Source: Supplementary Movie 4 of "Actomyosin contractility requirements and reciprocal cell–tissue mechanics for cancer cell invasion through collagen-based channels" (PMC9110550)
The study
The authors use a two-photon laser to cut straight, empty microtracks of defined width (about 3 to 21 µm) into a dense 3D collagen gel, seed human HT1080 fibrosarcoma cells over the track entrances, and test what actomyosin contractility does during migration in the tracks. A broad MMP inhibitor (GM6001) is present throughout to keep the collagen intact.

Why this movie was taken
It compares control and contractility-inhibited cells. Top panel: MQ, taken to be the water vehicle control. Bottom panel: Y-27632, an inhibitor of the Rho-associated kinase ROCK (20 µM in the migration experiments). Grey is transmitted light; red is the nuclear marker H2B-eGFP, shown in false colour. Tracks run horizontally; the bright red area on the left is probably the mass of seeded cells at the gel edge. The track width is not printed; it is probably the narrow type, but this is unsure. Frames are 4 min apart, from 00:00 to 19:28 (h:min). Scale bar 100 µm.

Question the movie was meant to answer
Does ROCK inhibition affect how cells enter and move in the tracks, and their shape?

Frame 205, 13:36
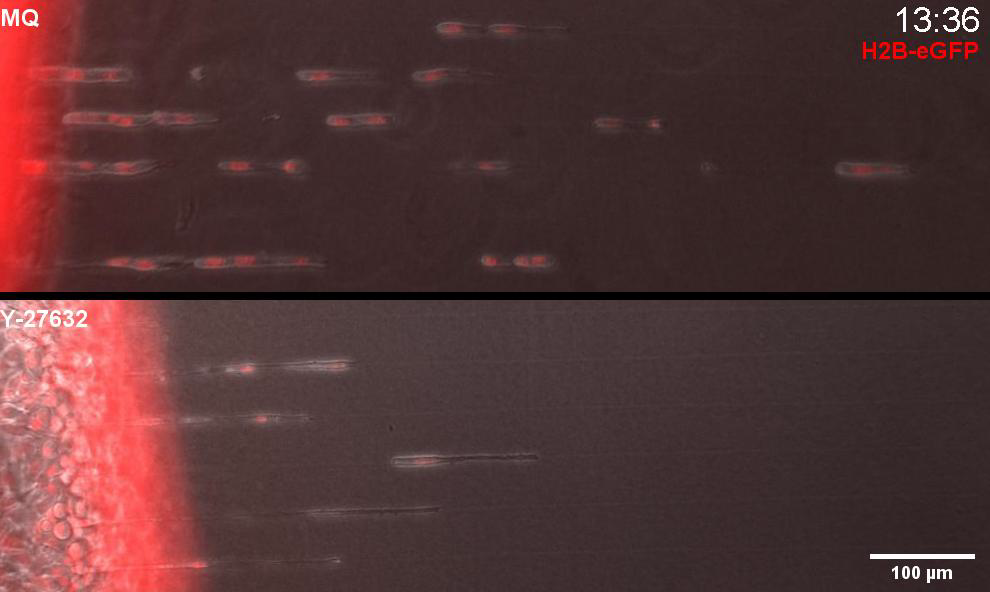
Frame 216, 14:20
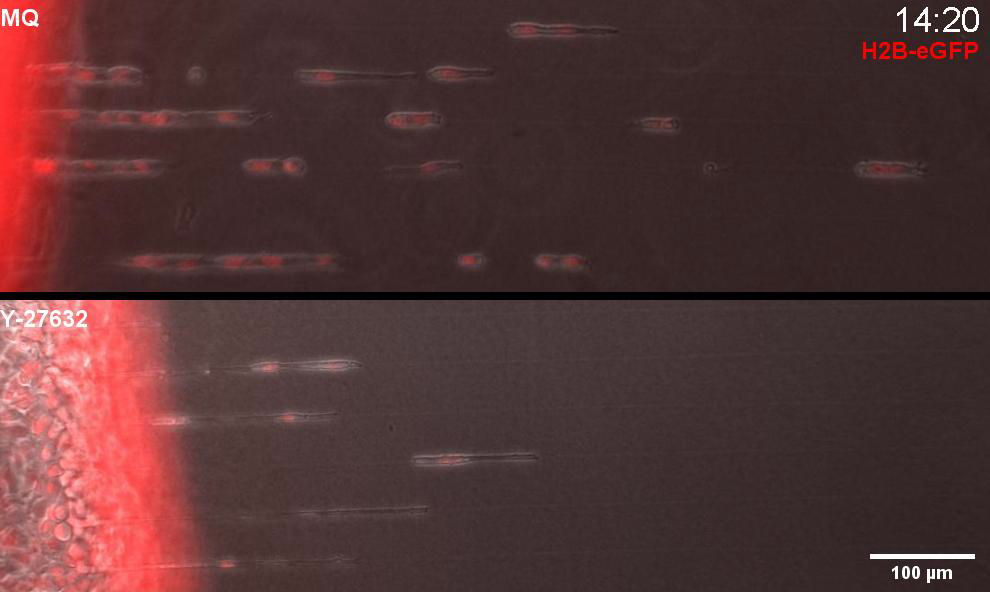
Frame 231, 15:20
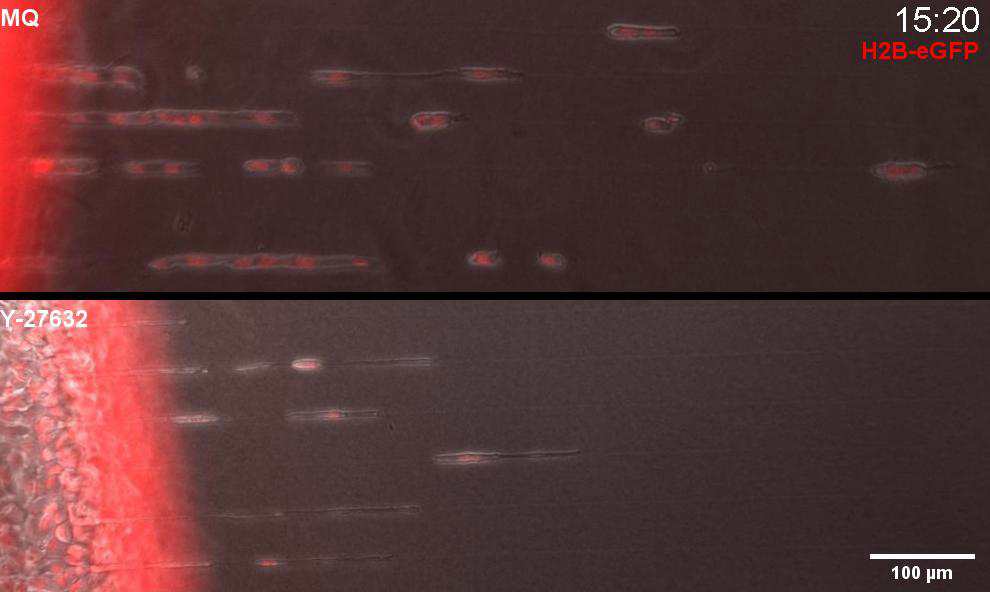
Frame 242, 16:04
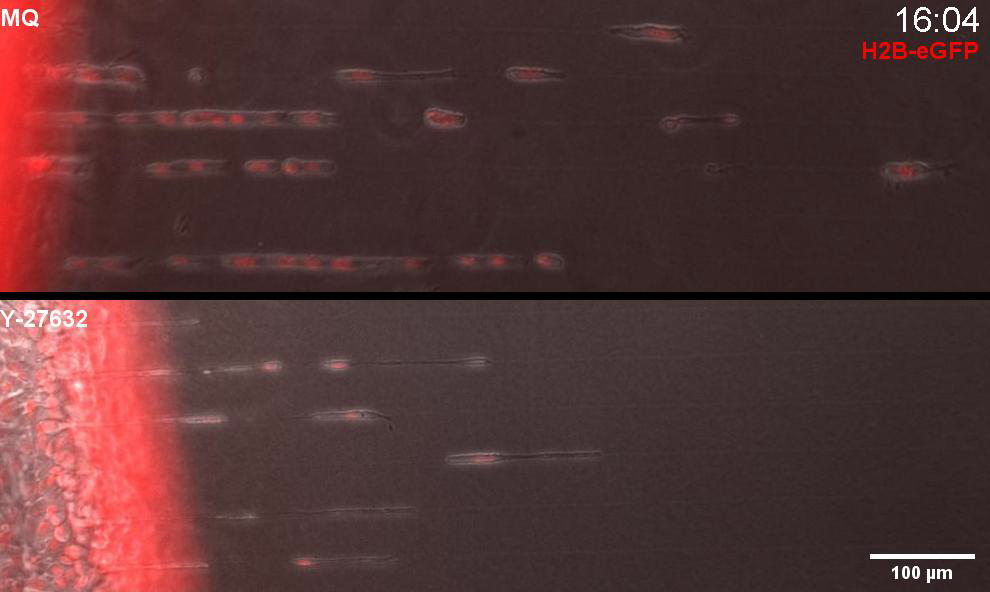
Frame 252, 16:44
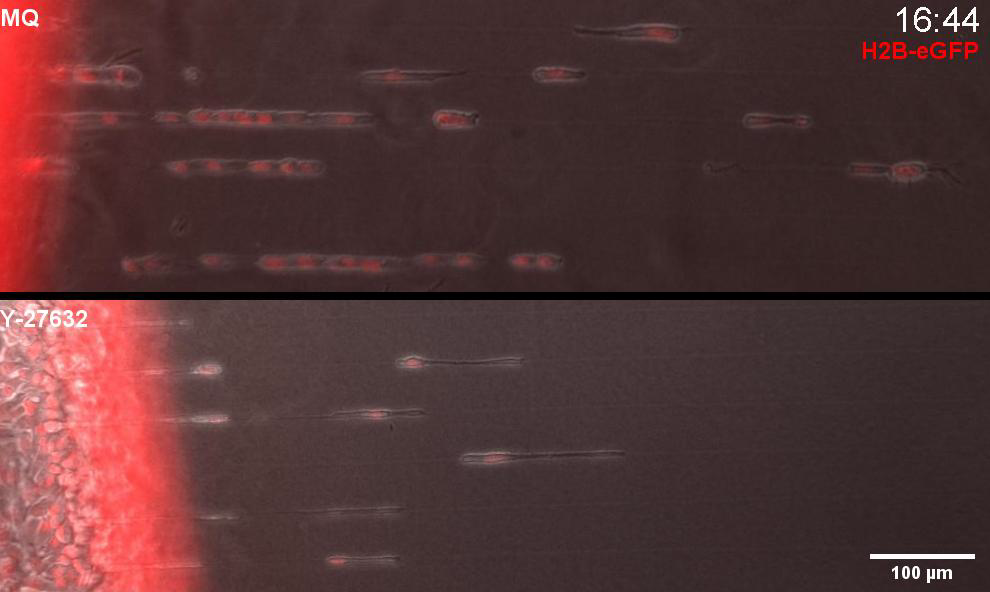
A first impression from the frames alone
Two ROCK-inhibited cells exchange places in one narrow track. The dim leader turns back from about 14:04, the nuclei overlap near 15:12, and they separate in exchanged order from about 15:28, each keeping its direction. Nuclear brightness serves as identity. Walk-past is described as rare for neural crest cells on narrow stripes (PMC5161303). Inference: soft, thin cells may share the lumen where contractile cells would plug it. The leader turns while the nuclei are still apart, so long-range contact through the follower's thin front may be the trigger.

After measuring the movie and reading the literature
Two cancer cells swap places inside one tunnel
In one filmed encounter in a narrow collagen tunnel, a front-running cancer cell under a contractility blocker turned back and slid past the cell behind it; with only one such event, and an apparent order change among untreated cells too, the blocker is not shown to be the cause.

What cannot be settled comes first. This is one event (1 of 1 treated encounter with full nuclear overlap), so a role for ROCK, a contact trigger and the geometry inside the lumen are all untested. The other movies offer no second treated narrow-track encounter.

The exchange itself is real. In the upper Y-27632 track a dim-nucleus cell leads and a bright-nucleus cell follows. The leader stops near frame 210, backs up from frame 212 (14:04), and the nuclear paths form an X. The nuclei form one spot at frame 228 and part by frames 232-233. At matched positions, follower before and left nucleus after are 395 and 276; leader before and right nucleus after are 238 and 371, so brightness travels with the cell. Fixed-brightness fits switch order once, between frames 227 and 228, though they nearly tie there and use levels taken from the same data. Single-frame intensities overlap, and one overlap frame sums low (7,718). The nuclei share one y-position, which argues against neighbouring tracks; depth is unresolved.

The movie holds a useful counter-example. In untreated row 1 two nuclei overlap for about an hour and separate with the brighter one still on the left, a rebound. So the measurement can tell the two outcomes apart.

The front seems to pass before the nucleus: a thin front lies beyond the leader from frame 216, with nuclei some 60 µm apart, and later joins the bright cell. Its owner at first is inferred. A thin line joins the cells for about 45 min before the leader turns, so contact is possible, not shown, as the trigger.

The proposed reason, that soft cells share a lumen which contractile cells would plug, is not established. In untreated row 4 the front cell appears to divide and one daughter ends up behind the large neighbouring nucleus, so the drug does not look required. Wall compliance may suffice: the paper reports 2-5 fold widening around treated cells (Fig. 4F). Against this, I saw no clear widening at the overlap, by a weak measure.

The parts of the paper I read do not mention passing. Fig. 4B labels matching strips 'narrow' and appears to print this track after the exchange without comment; Figs 1 and 3 were not opened. Walk-past is a named, uncommon outcome on stripes, 1.6% for neural crest cells (PMC5161303). What remains new is one case in an unusual setting. Counting pass, rebound and jam in many narrow tracks, with and without drug, would test the rest.

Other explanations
1. Rebound with brightness labels swapping (about 3%). For: nuclei merge fully. Against: both levels would have to swap within about 30 min at matched positions. Check case: untreated row 1 rebounds, with the brighter nucleus staying left (433/278 at frame 226, 472/340 at frame 270), so the measure can return the other answer.
2. Two focal planes or parallel tracks (about 4%). For: widefield projection cannot resolve depth; outline did not widen at overlap. Against: y-centres agree within a few pixels, and the next track with cells is about 50 px away.
3. Brightness set by position or glow (under 2%). For: glow does distort values near the gel edge. Against: same-position comparisons away from the edge.
4. ROCK inhibition permits passing (about 15%). For: treated cells in narrow tracks are longer with thinner nuclei (Fig. 5). Against: 1 untreated division-linked order change, about an hour of untreated nuclear overlap in row 1, and n = 1 treated.
5. Leader reversed spontaneously (about 50%). For: untreated cells also reverse, and the paper says single cells in wide tracks sometimes move backward. Against: the turn comes as the follower closes in.

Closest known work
Nearest opened: PMC5161303, a 1D collision model citing neural crest experiments: reversal 73.3%, sticking 25.1%, walk-past 1.6%. Same: walk-past as a named outcome on a confined path. Differs: flat stripes, head-on meetings, neural crest cells, no drug. What is left as new is only the setting: one walk-past after a leader's reversal, in a soft 3D collagen track cut narrower than a nucleus.
PMC9110550 (source, opened): shows the tracks, and likely stills around the event, but no exchange in the parts read.
PMC3773336 (not opened): the stripe collision assay; 2D.
PMC7985374 (not opened): MDA-MB-231 cells and doublets under confinement; exchange not checked.
From memory, not found by my searches: sliding of metastatic cells on narrow micropatterns and walk-past on nanofibres. Leads only, but they suggest that passing by cancer cells is already known.

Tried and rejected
- First crop was the wrong track; corrected in a check.
- Fits near the gel edge (x below about 210 px) were contaminated by glow and not used.
- Outline height as a test of side-by-side nuclei or widening: no increase at overlap, inconclusive.
- Untreated row 3, frames 177-202: the compact bright nucleus stays in front, so no exchange. The pair merging there near frame 187 has similar brightness and cannot be assigned.
- Untreated row 4, frames 66-90: first read as a simple exchange. A plate-like bar splits at frame 72, so I read it as a division with one daughter ending behind the larger nucleus. It is less well resolved than the treated crossing and was judged by eye.
- Rates of passing with and without drug: not computed, too few encounters.

